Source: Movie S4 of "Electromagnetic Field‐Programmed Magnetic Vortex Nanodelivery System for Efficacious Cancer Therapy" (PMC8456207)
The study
The authors make iron oxide nanorings of about 50 nm, coat them with a thermo-responsive, positively charged polymer (PEI-IBAm), load them with the drug doxorubicin (DOX), and test drug delivery to tumour cells and tumours with and without electromagnetic fields of different frequencies.

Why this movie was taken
It follows living adriamycin-resistant human breast cancer cells (MCF-7/ADR) in culture after the DOX-loaded nanorings (12.5 µg/mL DOX) are added; the methods mention no electromagnetic field for this experiment. Confocal imaging at 37 °C and 5% CO2. DOX is itself fluorescent and shown in red. Lysosomes are labelled with LysoTracker (Deep Red dye, displayed in green); red and green overlap appears yellow to orange. Membranes are labelled with DiO; blue is probably this channel, but the paper does not state its colour here. The methods also list Hoechst for nuclei. One merged panel, no printed clock or scale bar. The methods give one image every 5 min for 2 h, but the file has 33 frames, so the time per frame is uncertain.

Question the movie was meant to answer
Where is the DOX signal relative to the cells and their lysosomes, and does this change over time?

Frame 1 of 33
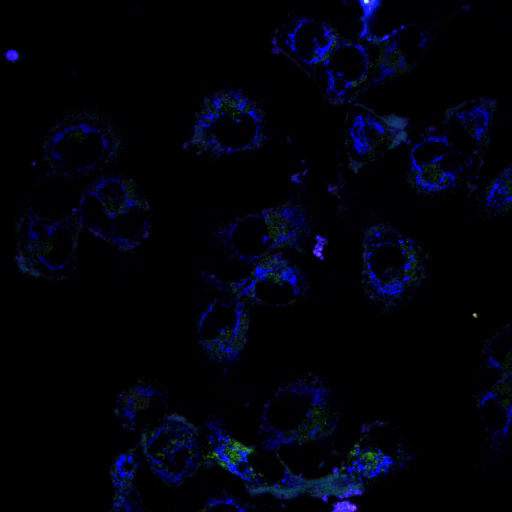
These drug-resistant breast cancer cells have taken in little detectable DOX so far. Their nuclei, DOX's main site of action, appear as dark ovals free of drug signal, and the cytoplasm shows almost none. The membrane signal, probably DiO, lies mostly on internal membranes wrapped around each nucleus, with only a faint cell outline, so the dye has probably already moved inward. LysoTracker, which accumulates in acidic compartments, marks fine puncta gathered mainly on one side of the nucleus, as expected for lysosomes clustered near the microtubule-organizing centre. Their load varies, and a few cells are much brighter than their neighbours.

Resistant MCF-7 lines typically pump free DOX out through P-glycoprotein, and acidic lysosomes can trap this weak base. A nanoring could bypass the pump at entry: its positive coat should bind the negatively charged cell surface, be endocytosed, and pass through endosomes to lysosomes. PEI may then help cargo escape.

DOX signal is clearest, overlapping the membrane signal, in clumps between cells, perhaps particle aggregates or dye-binding cell debris; faint traces edge some cells. The movie now tests whether DOX enters, meets lysosomes, and later separates from them. DOX fluorescence can be quenched on the carrier, so dim signal need not mean absent particles.

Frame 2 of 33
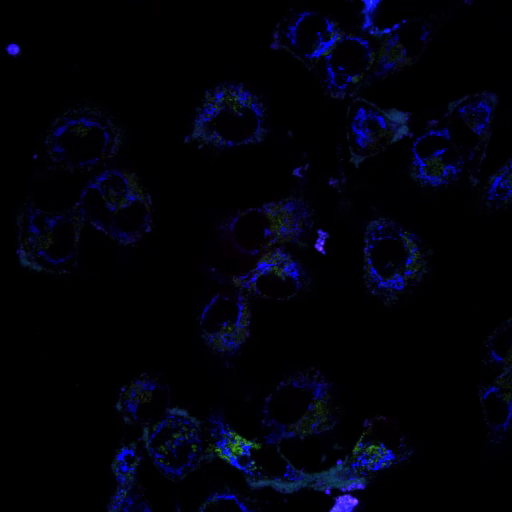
DOX is beginning to appear inside the cells. The cells keep the same arrangement, with perinuclear membranes and lysosomes still clustered beside the nucleus, yet the DOX signal within them rises by about a third in one step while LysoTracker holds steady. The gain is clearest in the central group, and most of it lies in the perinuclear cytoplasm where LysoTracker already sits. The small displacement shared by all cells and the debris is stage drift, not migration.

The signal is still too weak and fine-grained to resolve vesicles. A faint haze also surrounds the central pair and tints their nuclei, but other nuclei in the field gain a similar trace, so out-of-focus cytoplasmic signal explains it better than delivery to a particular nucleus. Free DOX entering and being trapped in acidic compartments could act this fast; nanorings would first have to settle, bind and be internalized, so a single step cannot say which form has arrived.

The DOX-positive clumps between cells keep their shape and brightness, so the cells are not visibly consuming them.

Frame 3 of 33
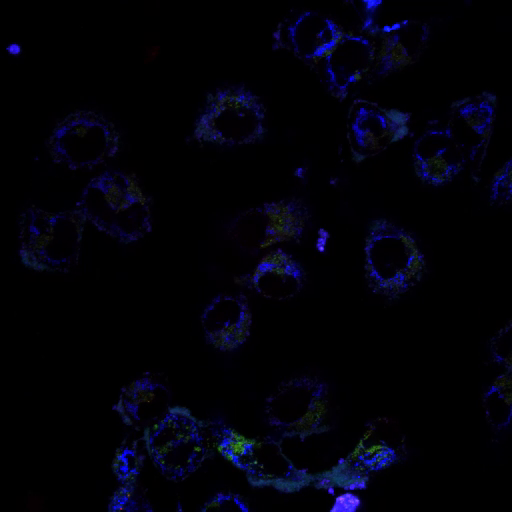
DOX continues to appear in lysosome-rich cytoplasm, though the signal is still weak. In several cells, including the central upper cell, the left-hand group and the triangular cell, the LysoTracker clusters beside the nucleus have moved slightly toward the overlap tone, and DOX within cells rises by about another quarter although the membrane signal falls. One or two small DOX-rich points now stand out in the lower-left cells. Punctate DOX within lysosome-rich cytoplasm is what endocytosed nanorings would give, but free DOX, a weak base trapped by acidic lumens, would look similar.

The focal plane has also shifted a little: the central upper cell has lost most of its nuclear membrane rim, and membrane texture has changed elsewhere. Some of the new overlap could therefore come from a different slice through the cells.

A faint, blurred DOX patch has appeared in a cell-free area near the triangular cell, possibly a particle cluster settling onto the dish. The weak haze over the central upper cell's nucleus is matched by similar faint signal over its neighbours' nuclei, so it is not evidence of nuclear delivery.

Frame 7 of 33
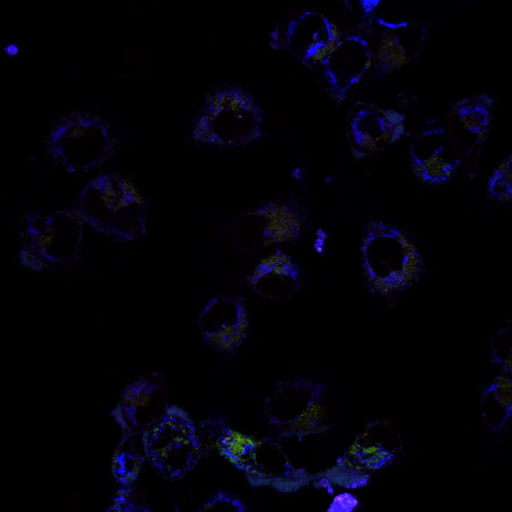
DOX is building up in the lysosome-rich cytoplasm, and this now looks like a real trend. Over these frames DOX within cells rises by about a quarter while LysoTracker slips slightly, so the clusters beside the nucleus shift toward the overlap tone in many separate cells: the central upper cell, the left-hand pair, the triangular cell and the large cell to the right of centre. Several of these keep their nuclear rims in focus, so a change of optical slice explains less of it. LysoTracker fading adds to the tone shift in some cells.

The drug follows the existing lysosome cluster, as expected if endocytosed nanorings are carried inward to acidic compartments, though trapped free DOX remains possible. The cells with the brightest LysoTracker, near the bottom, change least in tone, but this is masking by their strong dye: the left one gains as much DOX as any cell in the field, while the right one gains only a little.

Nuclei stay essentially dark, and the central upper cell's nuclear haze has not grown, so there is no sign yet of substantial drug release to the nucleus.

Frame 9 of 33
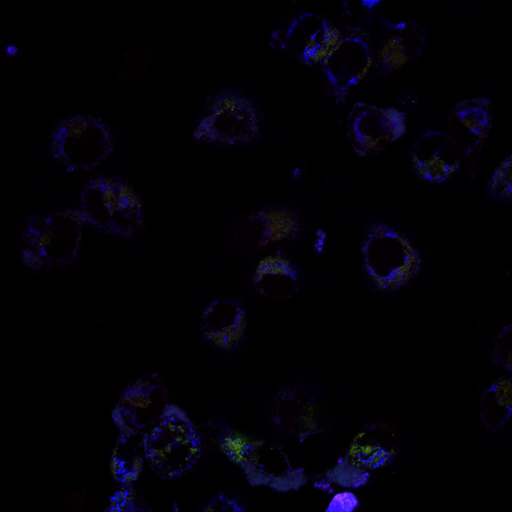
DOX is now resolving into discrete points within the lysosome cluster of at least one cell. In the upper cell of the lower-left group, the diffuse overlap beside the nucleus has sharpened into several small DOX-rich spots. This fits a few endosomes or lysosomes holding concentrated drug, probably delivered by nanorings, although acid-trapped free DOX could also produce it. Their DOX-dominated tone could mean heavily loaded lysosomes, weak LysoTracker, or endosomes not yet acidified.

The round cell near the bottom edges toward overlap as its DOX rises a little. The two lysosome-bright cells keep a LysoTracker-dominated tone, because strong dye dominates the DOX they already hold.

A focus change in the last step weakens comparisons of amount: membrane signal falls in many cells, and one lower cell nearly leaves the optical slice. Its LysoTracker loss is therefore not evidence of lysosome rupture. Nuclei still show no convincing DOX gain, so substantial release to them remains undetected.

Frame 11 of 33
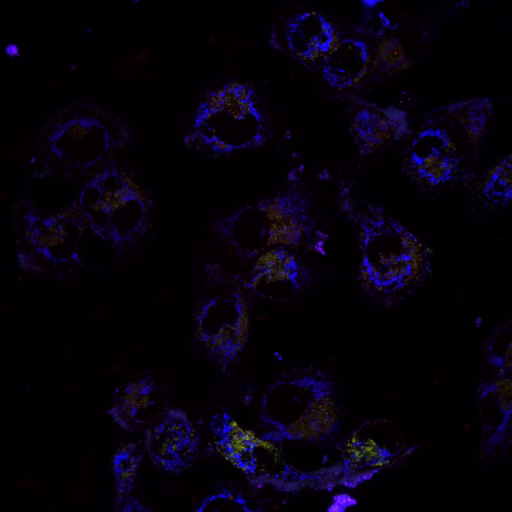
The new optical slice shows DOX sharing lysosome-rich cytoplasm across many cells, now more clearly as many separate vesicles. Frame 10 partly undoes the last focus shift, bringing the lower cell back with an intact LysoTracker cluster that overlaps DOX, so its lysosomes had not been lost. At frame 11 the focus jumps further, probably toward the dish, because broader, flatter cell margins appear. The sudden gain in membrane signal and puncta is therefore not a burst of uptake. Within this slice, the triangular cell and the large cell right of centre hold DOX-rich puncta beside the nucleus, and one upper-right cell has a single intense spot. This favours vesicular cargo, though acid-trapped free DOX still fits.

The central upper cell now shows a sharp nuclear rim around a dark interior; its earlier haze was probably out-of-focus cytoplasm, not nuclear drug.

Some faint DOX patches between cells stay in place and look sharper in this lower slice, so they are probably particles settled on the dish.

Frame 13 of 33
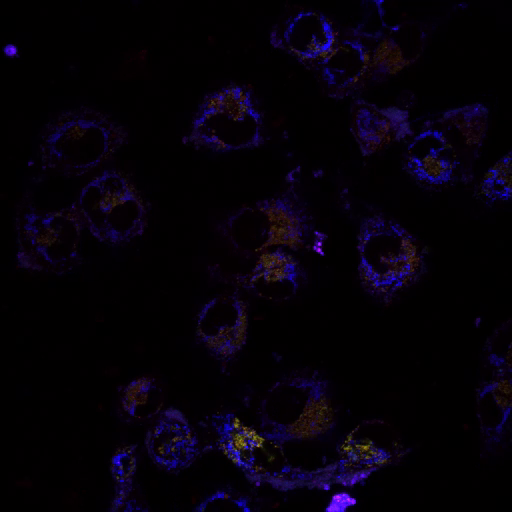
DOX keeps accumulating in lysosome-rich cytoplasm. In the left of the two lysosome-bright cells near the bottom, DOX rises by about a fifth over two steps while LysoTracker falls only slightly, so its overlap becomes balanced mainly because drug is arriving. In the right one, DOX barely rises and LysoTracker drops by about a fifth, so its similar change of tone mostly reflects dye loss or a change of slice. The lower cell of the central pair gains DOX and shifts further. The signal stays granular and in the same perinuclear clusters, as expected if cargo keeps arriving in acidic vesicles.

A few DOX-rich points also line the thin cytoplasm around the dark nucleus of the right-hand bright cell. They could be endosomes not yet gathered into the main cluster, though no inward movement can be followed.

The upper cell of the lower-left group pulls in its flat margin between frames 12 and 13 and becomes rounder. Focus also rises at frame 13, dimming membranes and flat margins, so part of this could be optical. The intense spot in the upper-right cell has already gone by frame 12, probably having left the slice. Nuclei remain dark, with no detectable nuclear delivery.

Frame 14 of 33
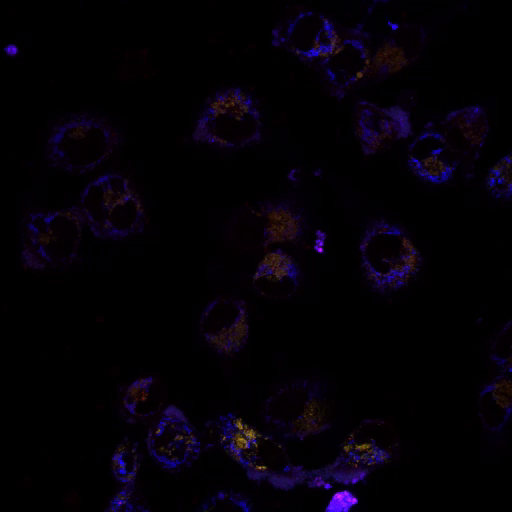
The clusters look more DOX-rich at this step mainly because LysoTracker drops, not because more drug has arrived. In the left lysosome-bright cell near the bottom, DOX holds while LysoTracker falls by about a tenth; in the right one, both fall, LysoTracker by more than a quarter. Bleaching, reduced acidity or the new slice could each cause this. LysoTracker is known to lose signal under repeated live imaging in other cells (PMC9618187), and the merged image cannot tell bleaching from a pH change. DOX remains in the same compartments throughout. The round cell beside them shows more distinct overlap puncta, and the small cell above it has a few DOX-rich points next to the nucleus.

One cell in the upper-right group shows a single round body at its edge, much larger than the puncta and carrying both signals. It may be a swollen or fused late endosome or lysosome, but it could simply have entered the slice.

Focus has moved again: membranes dim, and the large lower cell loses lysosome signal along with its membrane signal, so this is not lysosome rupture. Nuclei remain dark, so neither escape nor nuclear delivery is detectable.

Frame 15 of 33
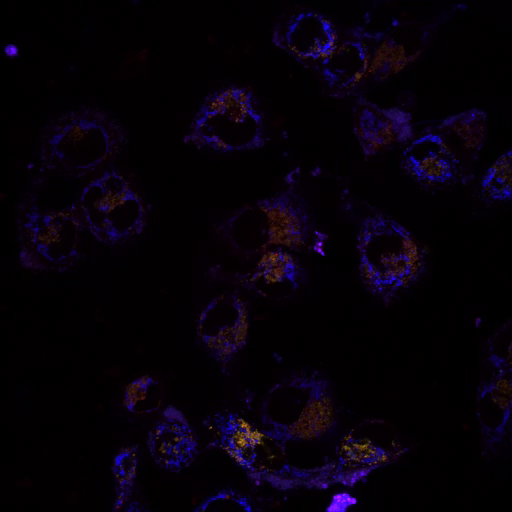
The cells hold more DOX than when a similar low slice was last seen at frame 12, so net accumulation is continuing. Flat cell margins and membrane texture return in nearly every cell at once, so the focus has probably moved back toward the dish, and the jump from frame 14 is not an uptake burst. Against frame 12, however, DOX is about 10-30% higher in most clusters, while LysoTracker is generally lower. Both processes now push the tone toward DOX. The left lysosome-bright cell gains clearly and the right one hardly at all, so loading differs between neighbours. The large lower cell regains a compact, DOX-leaning cluster, confirming that its lysosomes had only left the slice. In the lower cell of the central pair, a few DOX-dominated points stand out, possibly heavily loaded or less acidic vesicles.

The upper cell of the lower-left group stays small and round even in this low slice, so it really has drawn in its margin. A corner-shaped cell in the upper-right group is also pulling in its outer edge.

The large round body in the upper-right group is now a smaller spot, so slice position probably explains much of its appearance. DOX-bearing puncta intrude on the nuclear outline of the large cell right of centre, but their grain suggests cytoplasm beneath the nucleus. Other nuclei stay dark.

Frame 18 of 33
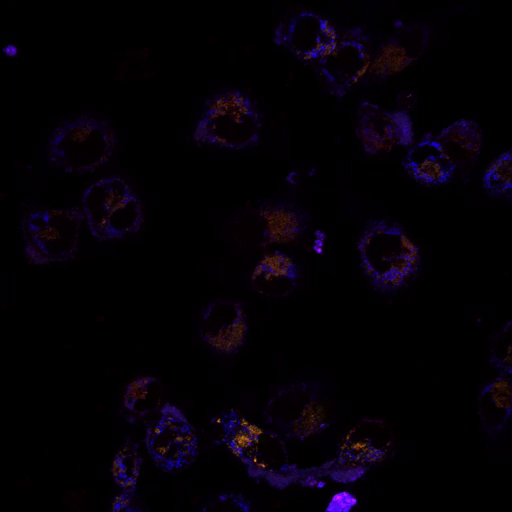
DOX loading slows while LysoTracker continues to fade. Through frame 17 the slice stays fairly steady, and most perinuclear clusters gain only a few percent of DOX while LysoTracker falls slightly, so both contribute to the continuing change of tone. At frame 18 the right-hand lysosome-bright cell looks strongly DOX-leaning, but it has lost DOX and lost still more LysoTracker. That is a change of slice with dye loss, not a burst of delivery.

One corner-shaped cell in the upper-right group is visibly retracting: its outer edge draws in step by step through both slices, and by frame 18 the cell is rounder and closer to its neighbour. Stress from the drug or polymer, phototoxicity or ordinary motility could each cause this. Elsewhere, frame 18 probably lies higher in the cells: thin margins vanish and most membranes dim together, so rounder outlines there need not be retraction. In the large cell right of centre, most puncta within the nuclear outline disappear, supporting cytoplasm beneath the nucleus rather than nuclear DOX. The round cell near the bottom shows coarser overlap patches, perhaps grouped or fused vesicles, or simply a different slice.

DOX remains perinuclear and granular and nuclei stay dark, so escape remains undetected.

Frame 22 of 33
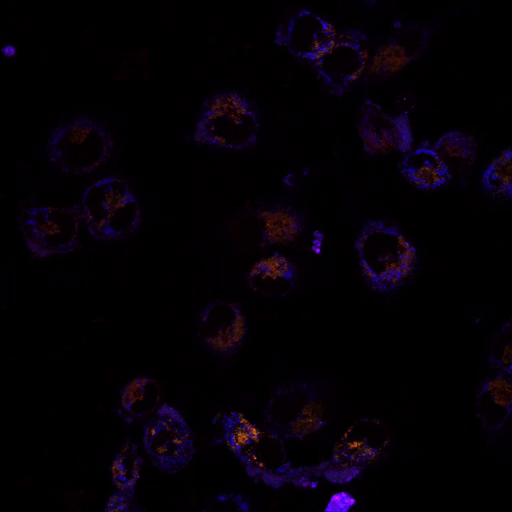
The perinuclear vesicles gain only a little more DOX, and much of the continuing change of tone comes from LysoTracker fading. Over frames 18 to 22, DOX rises by roughly 5-15% in most clusters, including the left lysosome-bright cell, the central pair and the small round cell at lower left, while LysoTracker falls by a similar fraction in many of them. Focus varies little and the clusters stay beside the nucleus, so slow continued delivery is plausible. The dye loss could be bleaching or some loss of acidity, perhaps from PEI buffering, which this merged image cannot separate.

Loading remains uneven, and some perinuclear DOX no longer has much LysoTracker with it: in two upper-right cells DOX stands almost alone. Dye loss from compartments that had little LysoTracker to begin with is enough to explain that, so it is not by itself escape. One of these cells continues to round up against its neighbour. The DOX points in a small round body in the upper-right group fade and reappear, consistent with vesicles crossing the slice rather than new uptake.

DOX stays granular, cytoplasm outside the clusters does not brighten relative to them, and nuclei remain dark. Grains inside the nuclear outline of the large cell right of centre still resemble overlapping cytoplasm. The drug therefore appears largely retained beside the nucleus, with no detectable escape.

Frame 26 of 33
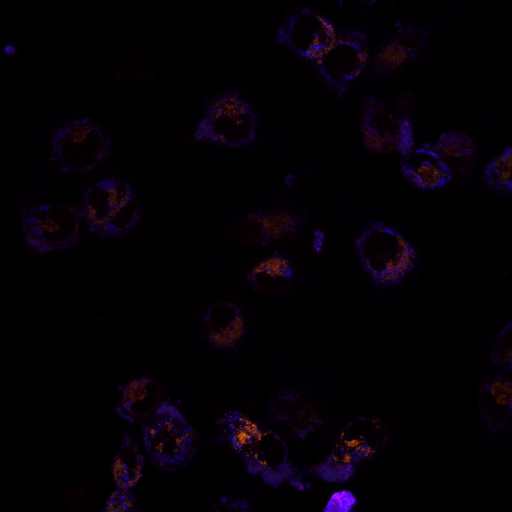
The cells keep the drug in acidic vesicles, and its gain relative to LysoTracker is now slow. The main step, at frame 23, is a change of slice: the large lower cell loses both membrane and lysosome signal and stays dim, so it again left focus rather than losing its lysosomes. From frames 23 to 26 the slice is steadier, and most clusters change little.

In the two lysosome-bright cells, overlap lies in coarser patches, with a second patch clearer in the right-hand cell by frame 26. Loaded vesicles may be clustering or fusing, as late endosomes and lysosomes often do, but this resolution cannot separate that from movement through the slice.

The isolated grains inside the nuclear outline of the large cell right of centre have gone, again arguing against nuclear DOX. Nuclei remain dark and no cytosolic haze spreads, so escape is still undetected.

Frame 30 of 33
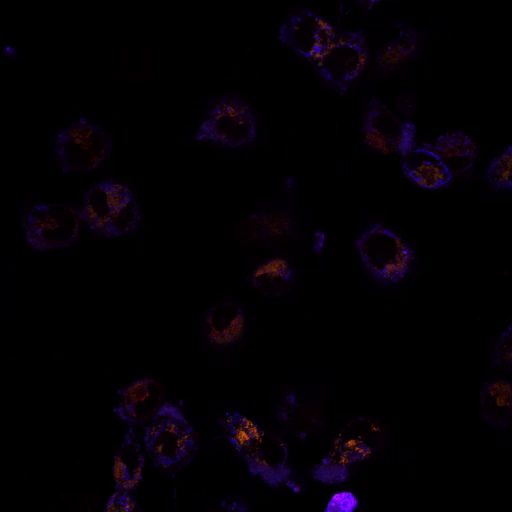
The cells still hold DOX beside the nucleus, with little evidence of further net accumulation. Cluster signal and tone change little through frame 28. At frames 29 and 30 the central upper cell loses DOX, LysoTracker and membrane signal together, and debris between cells dims too, so the slice has moved; this is not drug efflux or lysosome loss. The lower cell of the central pair keeps its compact cluster.

In the new slice, the right-hand lysosome-bright cell and the round cell at lower left show overlap spread through more separate puncta beside or around the nucleus. That weakens the earlier suggestion of vesicle fusion, since slice position could account for the coarser patches. The cell above that round cell looks more DOX-dominated, but its DOX falls slightly while LysoTracker falls more, so fading or reduced acidity explains this better than continued loading.

Nuclei stay dark and no cytosolic haze spreads. The near-constant DOX would fit uptake nearing balance with supply, but the focus shift prevents calling a plateau.

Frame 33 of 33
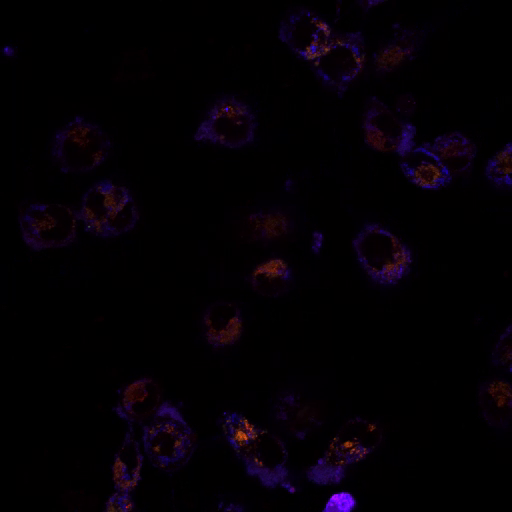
The cells end the movie with DOX still held in perinuclear, largely lysosome-rich cytoplasm and no detectable delivery to the nucleus. The central upper cell regains faint overlap, confirming that its earlier loss was a change of slice. Most clusters keep their tone, including those of the central pair, so any further net loading is too slow to detect in most cells. The upper-right group may still be gaining a little, since DOX and LysoTracker rise together there, but a better-centred slice would do the same.

In the right-hand lysosome-bright cell, the main patch breaks into smaller puncta and then looks compact again, which fits vesicles shifting or crossing the slice better than lasting fusion. Its left neighbour shows a few DOX-dominated points beside its cluster. They may be heavily loaded or less acidic vesicles, but they remain punctate and are not evidence of escape.

Overall, DOX rose from almost undetectable to broad overlap with LysoTracker and did not visibly move away from it. In two upper-right cells and some on the left, however, so little LysoTracker remains that lysosomal residence can only be inferred from position. Lysosomal retention is the simplest reading, whether on nanorings or as acid-trapped free drug. Small or quenched amounts elsewhere could be missed.

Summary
These resistant cells begin with almost no detectable DOX: at frame 1, nuclei are dark and perinuclear clusters are dominated by LysoTracker. DOX begins to rise in lysosome-rich cytoplasm by frames 2-3, and the trend is clear across many cells by frame 7. Discrete DOX-rich puncta follow at frames 9-11. In similar low slices, most clusters hold roughly 10-35% more DOX at frame 17 than at frame 12; the rise then slows, and mean DOX within cells changes little from frame 22 to 33, although focus shifts prevent calling a plateau. LysoTracker falls throughout, to about 40% of its initial level within cells, so the change of tone exaggerates drug loading. The likely route is binding of positively charged nanorings to the surface, endocytosis and transport to acidic lysosomes, as shown for other DOX-loaded iron oxide particles (PMC7324358), but neither particles nor entry is resolved here, and acid-trapped free DOX would look similar. Two cells also draw in their margins and round up. Nuclei stay dark to frame 33. At the stated 5 min interval, frames 7, 22 and 33 would be about 30, 105 and 160 min, but 33 frames do not fit 2 h, so these times are provisional.

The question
Largely answered for location, only partly for amount. DOX goes from nearly absent in cells (frame 1) to granular signal in the LysoTracker-rich perinuclear cytoplasm (frames 7 and 14), and stays there to the end (frames 22 and 33). DOX and LysoTracker vary together from pixel to pixel throughout (correlation about 0.84 at the start and 0.93 late), which part of any bleed-through would also produce. Cytoplasm poor in LysoTracker carries only about a quarter to a third of the DOX in the clusters, early and late, so there is no selective cytosolic spread. Faint nuclear signal stays far below that of the perinuclear clusters, as out-of-focus light would; in the companion movie with a 360 kHz field, nuclear DOX instead ends well above cytoplasmic. A few cells keep perinuclear DOX with hardly any LysoTracker left, which dye loss can explain. Merged channels, changing focus and possible DOX quenching on the carrier leave amounts, carrier release and weak escape unresolved.

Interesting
1. LysoTracker loss has two paces. In the flat material between cells it falls by about 40% from frame 4 to 8 and by about 80% by frame 14, with membrane dye nearly steady to frame 8, whereas most perinuclear clusters hold their LysoTracker over frames 4-8 and lose it later. The flat material is probably not lysosomal, so its loss may be dye release or bleaching and cannot calibrate the lysosomes. Later cluster loss could be bleaching, known for LysoTracker in live imaging (PMC9618187), or PEI or drug raising lysosomal pH. High confidence in the loss, low in the cause. Image LysoTracker-only and particle-without-DOX controls, and measure lysosomal pH with a ratiometric probe.

2. Neighbouring cells load unevenly. The left of the two lysosome-bright cells gains DOX from the first frames and ends strongest, but its right-hand neighbour, second brightest in LysoTracker, ends with ordinary DOX. A larger acidic compartment may be a larger drug sink that keeps DOX from the nucleus, but this pair gives it only mixed support. High confidence in the difference, low in the cause. Compare z-stacks per cell, with bafilomycin, free DOX and separately labelled nanorings.

3. Two cells really round up. The upper cell of the lower-left group draws in its flat margin at frames 12-14, losing about 30% of its area between similar low slices, and one upper-right cell retracts its outer edge steadily from about frame 11 to 23, then stops. This could be early drug or PEI stress, phototoxicity or ordinary motility. High confidence in these two cells, low in the cause; other cells look compact mainly as focus rises. Compare untreated, carrier-only and unilluminated cells, using z-stacks and a viability dye.

